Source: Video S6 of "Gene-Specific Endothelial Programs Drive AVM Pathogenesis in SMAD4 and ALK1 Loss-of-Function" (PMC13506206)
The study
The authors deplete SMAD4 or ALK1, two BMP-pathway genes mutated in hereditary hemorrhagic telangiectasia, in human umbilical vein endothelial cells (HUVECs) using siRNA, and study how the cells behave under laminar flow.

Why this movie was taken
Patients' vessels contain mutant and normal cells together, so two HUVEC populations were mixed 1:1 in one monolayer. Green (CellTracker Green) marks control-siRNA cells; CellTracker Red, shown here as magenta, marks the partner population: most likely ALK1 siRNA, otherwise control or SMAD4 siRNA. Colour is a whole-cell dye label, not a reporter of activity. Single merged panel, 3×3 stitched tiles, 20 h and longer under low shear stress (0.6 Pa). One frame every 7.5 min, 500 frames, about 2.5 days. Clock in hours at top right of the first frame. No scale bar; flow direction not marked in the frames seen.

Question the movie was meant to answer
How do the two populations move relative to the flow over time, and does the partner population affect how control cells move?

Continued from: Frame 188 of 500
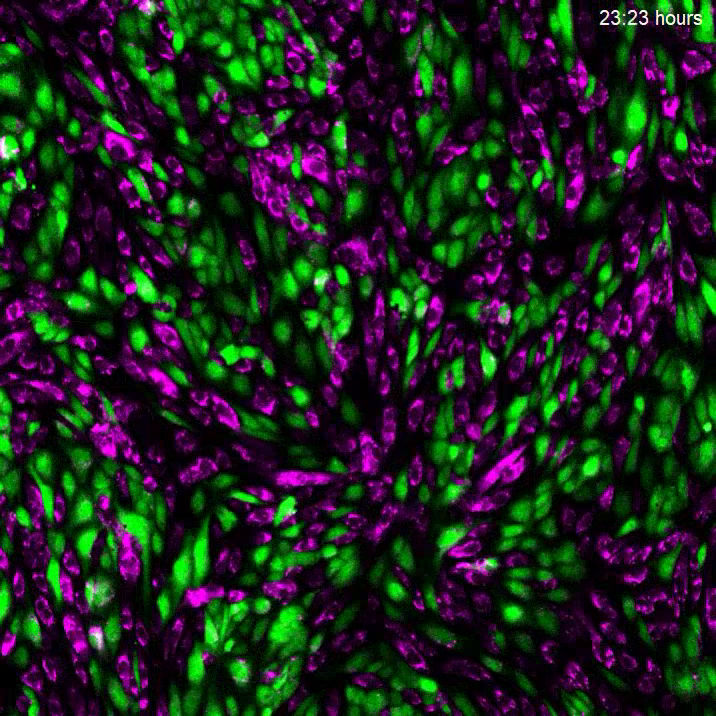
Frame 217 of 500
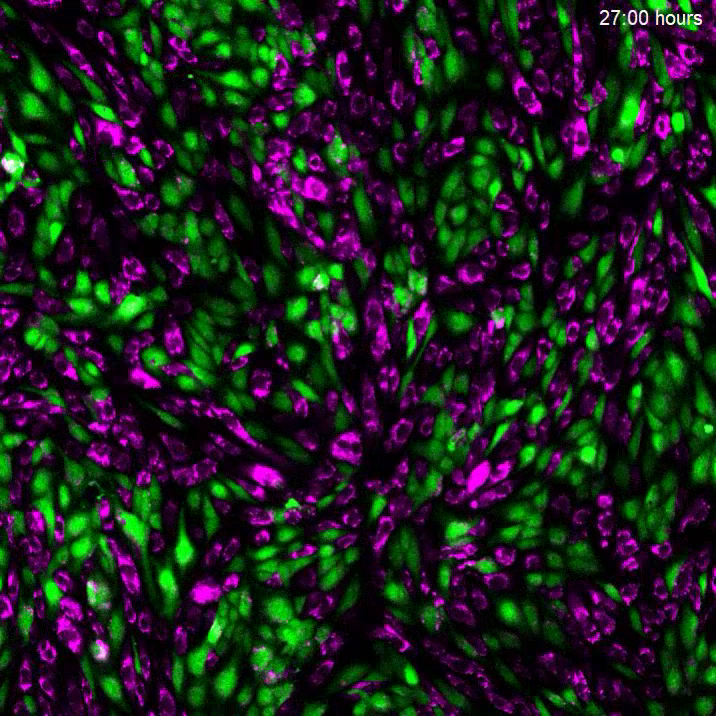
The sheet loses more control cells while neighbours keep exchanging places, and its shared axis begins to loosen. At left centre, the angular control in the arched row shrinks from its edges, sheds specks and by 24:38 is split beside a small, bright clump. That clump stays where it formed while surrounding cells close around it, which fits apoptosis with a remnant left stuck to the sheet or substrate, although the dye cannot show the pathway. In the upper-left domain, a bright control fragment appears at 26:30, is drawn for one frame into a straight strand and is then a speck, as a tethered piece caught by the flow might be.

On the lower-left seam, what earlier notes treated as one large control now separates into two cells, which slide past each other. With no rounding visible, they were more likely abutting neighbours than daughters of a division.

Partner cells now fill much of the dark area beside the left-hand respreading cell. Near the convergence site, a spindle-shaped partner withdraws its inner end and becomes plump, mostly by 25:15. Cells cover the opening above that site, but a dark lane widens below it, consistent with shifting tension or dim cells. After 27 hours, alignment has slipped to about 0.4 in controls, and neither population clearly drifts, so any partner effect on control migration remains unresolved.

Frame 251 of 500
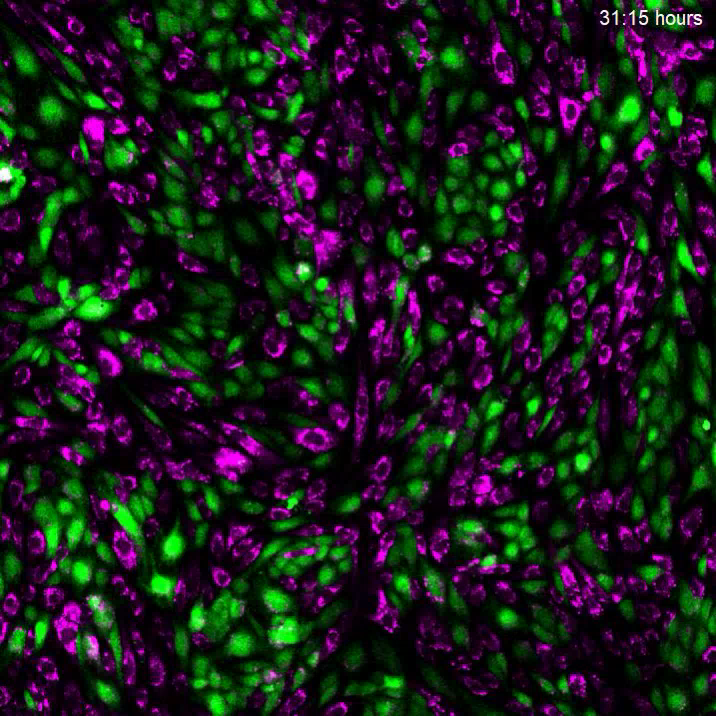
The sheet now moves coherently for the first time, fastest in the left half. Left of the convergence site, the quickest cells of both populations shift about a cell length away from it: the bright, ragged partner cell, a rounder partner beside it, the compact partner farther out and a bright control at left centre. The average cell there covers about a third of a cell length over these four hours; cells in the centre and on the right drift the same way at roughly half that pace, and some still go elsewhere. The direction is oblique to the local axis on the left and nearly square to it on the right, so cells are not simply sliding along the way they point. Junctional coupling, relaxing tension or a flow cue could each carry both genotypes, and without a known flow direction it cannot be called upstream migration.

Partner cells are also lost: a bright, compact one by the lower-left seam vanishes between 27:45 and 28:23, too abruptly for crawling, so it probably detached. Another, right of the convergence site, turns ragged, then loses most of its bright body after 30:30, perhaps by death or detachment. The upper-right control island packs into a cobblestone. With both populations moving together, no partner-specific effect is evident.

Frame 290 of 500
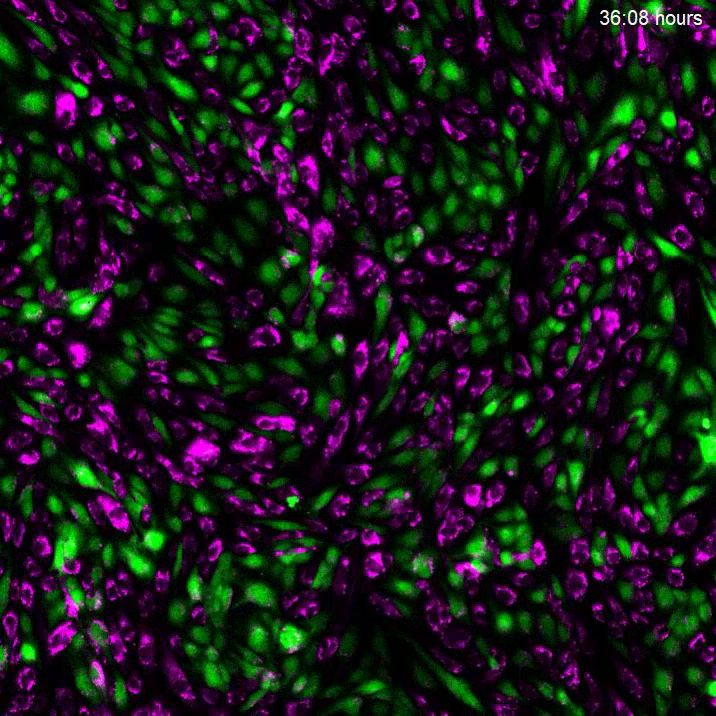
The coherent movement spreads beyond the left half: cells in the centre and on most of the right side now travel the same way at close to the left half's pace, with the lower right lagging. The bright, ragged partner cell advances steadily; partners farther out follow a similar course. At the lower-left seam, a control cell moves along its own axis, trailing a long tail that is stretched by 32:53–33:45 and mostly retracted by 36:08. This suggests front-led crawling with delayed rear release, while its partner neighbour advances alongside. Two compact controls behind them shift less in the same general direction; the lower one re-elongates on the way. The remnant of the control lost near 25 h stays fixed as cells pass it, which argues against stage drift.

A bright round control in the lower patch stays put, and the upper-right control island loosens, indicating transient packing. As cells set off, the old shared axis weakens (control alignment about 0.3), so directed travel is replacing it rather than following it.

Nine hours of persistence makes a brief relaxation of tension less likely than sustained polarity or junctional guidance, perhaps a late flow response. Flow direction remains unknown. Both genotypes take part at variable speeds, so no partner effect is evident.

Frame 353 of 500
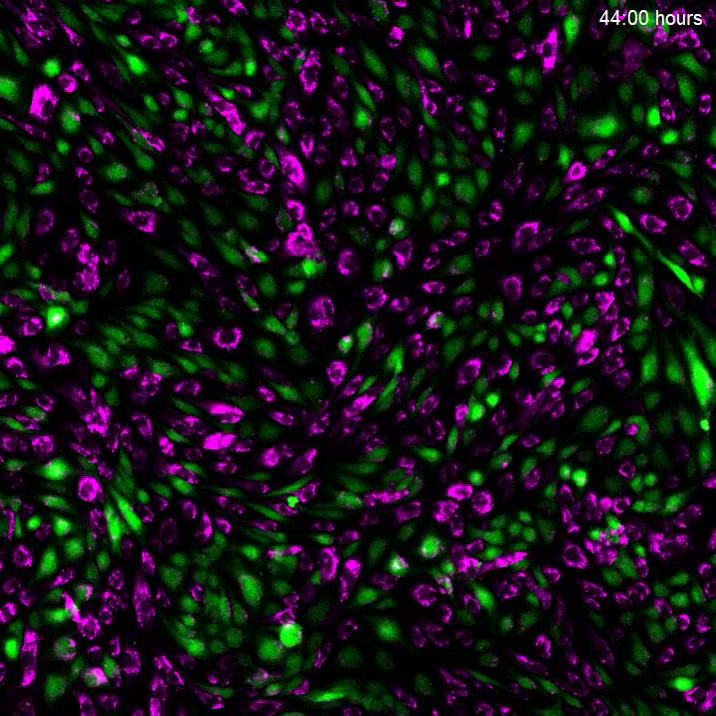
The coherent movement is now nearly sheet-wide: by 44 h close to nine in ten tracked cells of either population have a component in the same direction, with only the lower right clearly slower. A compact upper-right control and a bright partner right of the convergence site shift about a cell length or less that way, toward the site rather than away from it. This favours a shared directional cue, possibly flow, over local release of tension, although cell-to-cell guidance remains possible. The outermost compact partner travels fastest, about three cell lengths at a fairly steady rate. The seam partner advances more slowly and rounds up, while the two controls behind it stretch into parallel spindles, probably aligned by shared contacts.

Meanwhile the old shared axis has largely dissolved (control alignment about 0.25), and controls on the left now tilt toward the direction of travel.

The bright, ragged partner stops leading: it narrows to a teardrop by 40:00 and is gone by 41:23, probably through detachment or death. A small partner body beside it persists, but division was not resolved.

The bright control in the lower patch stays put, as does the fixed remnant. Both genotypes move at variable speeds, and without a known flow direction or controls-only sheet, partner influence remains unresolved.

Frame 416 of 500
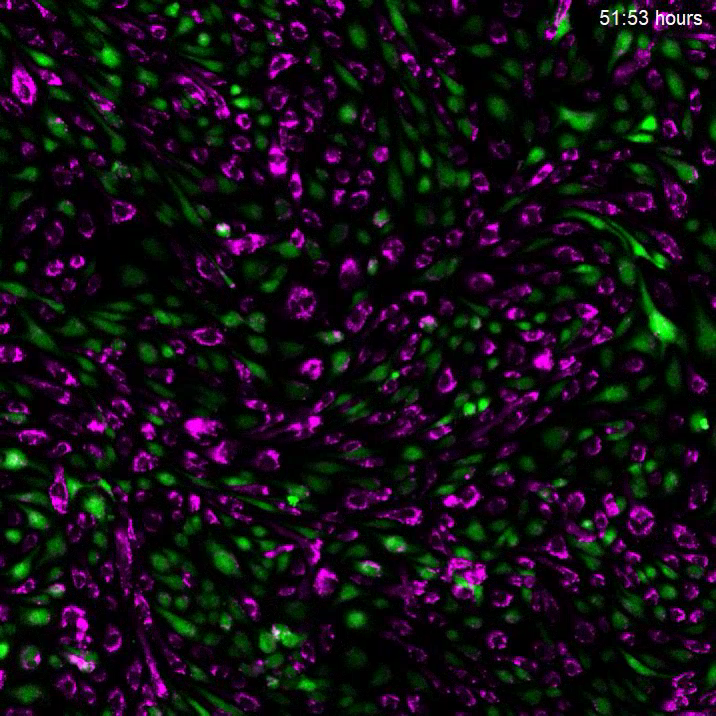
The whole sheet now migrates in one direction, and its cells begin to lengthen along that course. Cells right of the convergence site, including a bright partner and a large control near the right margin, advance roughly one cell length, the quickest up to two, and controls in the lower patch follow. More than nine in ten tracked cells share the direction, and the fixed remnant stays put, so this is not stage drift. The old axis, which lay across the travel direction, has given way: controls in the left half now lie within about 15 degrees of their course (alignment about 0.5), while the right half is still poorly ordered. Migration became directional first and elongation is turning to match it, so travel may reorganise shape, or flow may set the two with different delays.

At the lower-left seam, the two control spindles part after 46:38. One arches and spreads a forked front against the seam partner; the other rounds up behind it. The bright control in the lower patch breaks into an irregular, granular cluster after about 50:30, probably dying.

Both genotypes travel together at about a tenth of a cell length per hour, which fits a shared cue or coupling; without a controls-only sheet, partner influence remains unresolved.

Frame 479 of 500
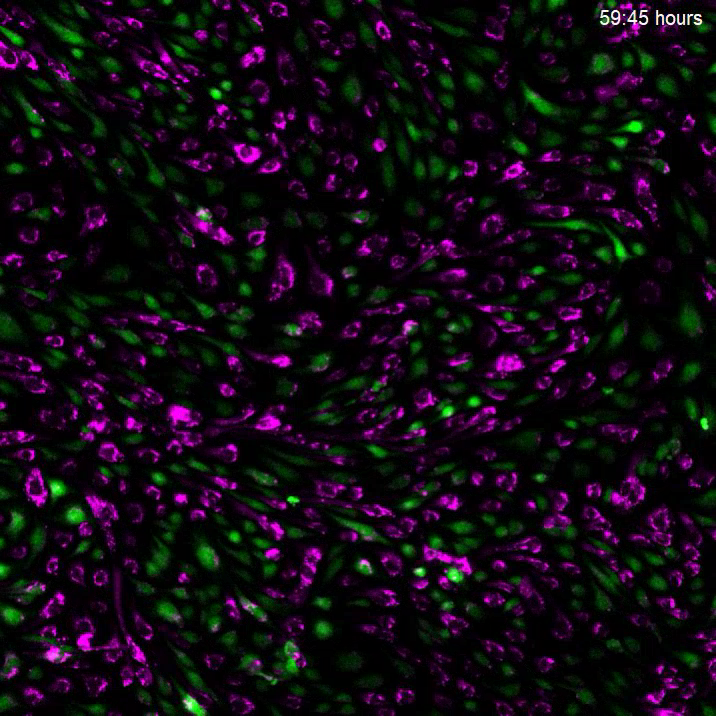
The sheet keeps migrating in the shared direction, and one cell loss now suggests that this is upstream. Near the right margin, the large bright control lets go along one end at about 53:30, narrows, and by 54:00 swings round on its remaining tether to stream in line with the sheet's course but pointing backward. The strand then slips that way and is gone by 59:45. A half-detached cell swinging like a flag is what flow toward the rear would do, and the fragment drawn into a strand at 26:38 lay along the same line, so the neighbours are probably crawling against flow, as endothelial cells often do in other work [PMC4798962]. Elastic recoil could also have swung it, and one clear case is not proof. If right, the sheet's earlier shared axis lay across the flow.

At the lower-left seam, the arched control withdraws its long rear arm by about 54:30 and becomes compact while following the seam partner. Behind it, a ribbon-like partner gathers its body at the front and thins its rear, consistent with front-led crawling and slow rear release. Another partner near the convergence site extends a process ahead as it advances.

Elongation now follows travel across most of the sheet (control alignment about 0.5, within 10 degrees of the course). Both genotypes advance at similar speeds, but a partner effect remains untestable without a controls-only sheet.

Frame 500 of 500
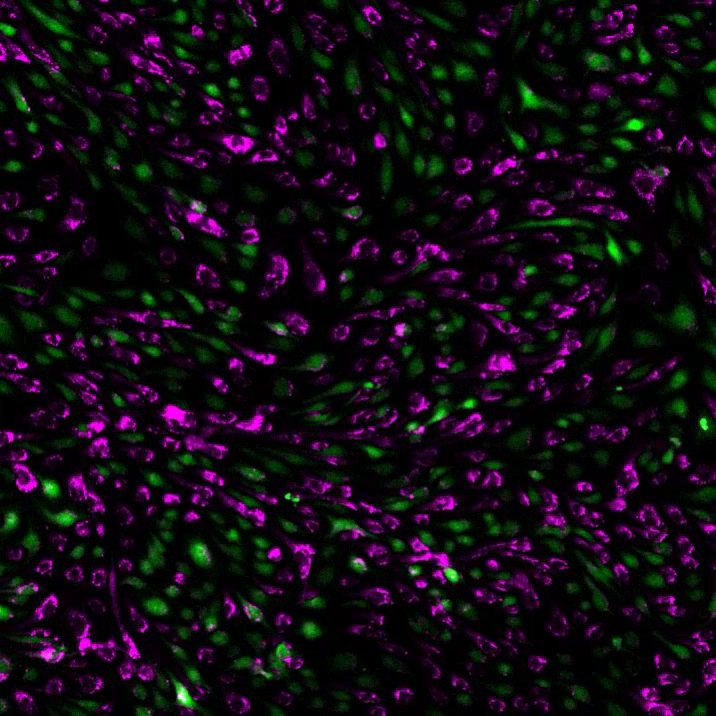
At the end of the movie both populations are still migrating the same way, and their cells now also lie along that course. Over about two and a half hours most cells advance less than a cell length, but unevenly: a jagged partner cell at lower left moves about one cell length, while a bright control at upper right barely moves beside neighbours that advance. The fixed remnant hardly moves, so the cells are crawling rather than the stage drifting.

Individual controls also re-form protrusions. A rounded one at lower left flattens into a wedge by about 61:00, and a slender upper-right one broadens into a pointed, triangular form, probably through renewed actin-driven spreading.

After 62 hours the sheet is directional and increasingly aligned: control alignment has reached about 0.55, as high as at its first peak near 19 h but on a different axis, now within about 10 degrees of the direction of travel. Partners share this axis at about 0.35, though their dye has gathered around the nucleus and reports cell outline less well. The populations remain mixed and keep similar pace. That fits a shared flow cue or junctional coupling, but whether partners influence controls needs a known flow direction and a controls-only sheet.

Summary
Control and partner endothelial cells, probably ALK1-depleted, formed one sheet that first aligned on one axis without travelling, then travelled together and realigned along its course. At 0 h the genotypes were intermingled in swirling domains with no common axis. Within about 6 h both populations turned toward a shared axis; control alignment (0 random, 1 parallel) rose from 0.05 to 0.45 and peaked near 0.6 at 19 h. Cells still elongated, contracted, respread and exchanged neighbours with little net progress, probably through actomyosin tension and junction turnover. From about 27 h both genotypes began moving coherently, fastest in the left half; the centre and most of the right followed by 32–36 h and the lower right by about 48 h. The old axis, roughly across the direction of travel, dissolved by 44 h, and a new one, within about 10 degrees of it, reached 0.55 in controls by 62 h. A flow cue, spread or reinforced through junctions, is the likeliest cause.

Individual cells of both populations died or detached without lasting tears, and the populations stayed mixed.

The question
The movie answers this partly. Both populations move without common direction at first, then together: after 40 h their mean speeds differ by less than a tenth, at about a tenth of a cell length per hour. Partners drift slightly more than controls between 24 and 36 h, but neighbours move together, so a few domains cannot make this a genotype effect. Movement is probably against flow: a half-detached control swings round at 54 h to stream backward. That is one clear case, because flow direction is not marked.

Whether partners affect controls is not answered. In two companion mosaics control-dye cells end up moving the same way in the field, but one begins drifting in the first hours and the other only after about 40 h. The partner could set this timing, but the movies lack captions and density may differ. Matched movies with known partner identity and flow direction are needed.

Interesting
1. *Two alignments.* Cells first lie across, then along, the later travel direction. In other work HUVECs below about 10 dyn/cm² lie misaligned or across flow [PMC4337723], and VEGF-A promotes perpendicular alignment while polarity points upstream [PMC7960671]; this sheet is at 6 dyn/cm². I am confident of both axes, less so that the first is across flow. Test: mark flow direction, vary shear and VEGF-A, and measure cell axis over time.

2. *Late, spreading directionality.* Travel starts after about 27 h on one side, and elongation follows it by many hours. Polarity passed through junctions, or uneven shear or density, could explain the spread. I am confident of the order of events; flow onset is not shown. Test: velocity-correlation maps, Golgi position, reversed flow and VE-cadherin or α-catenin perturbation.

3. *Sealed cell losses.* Single cells shrink, fragment or vanish, and neighbours cover several of the sites; one remnant stays fixed for over 35 h while the sheet moves past it. This suggests extrusion or death with active closure. I am confident of the losses, less so of their mechanism. Test: caspase and membrane-integrity reporters with a junction marker, counting losses by genotype.

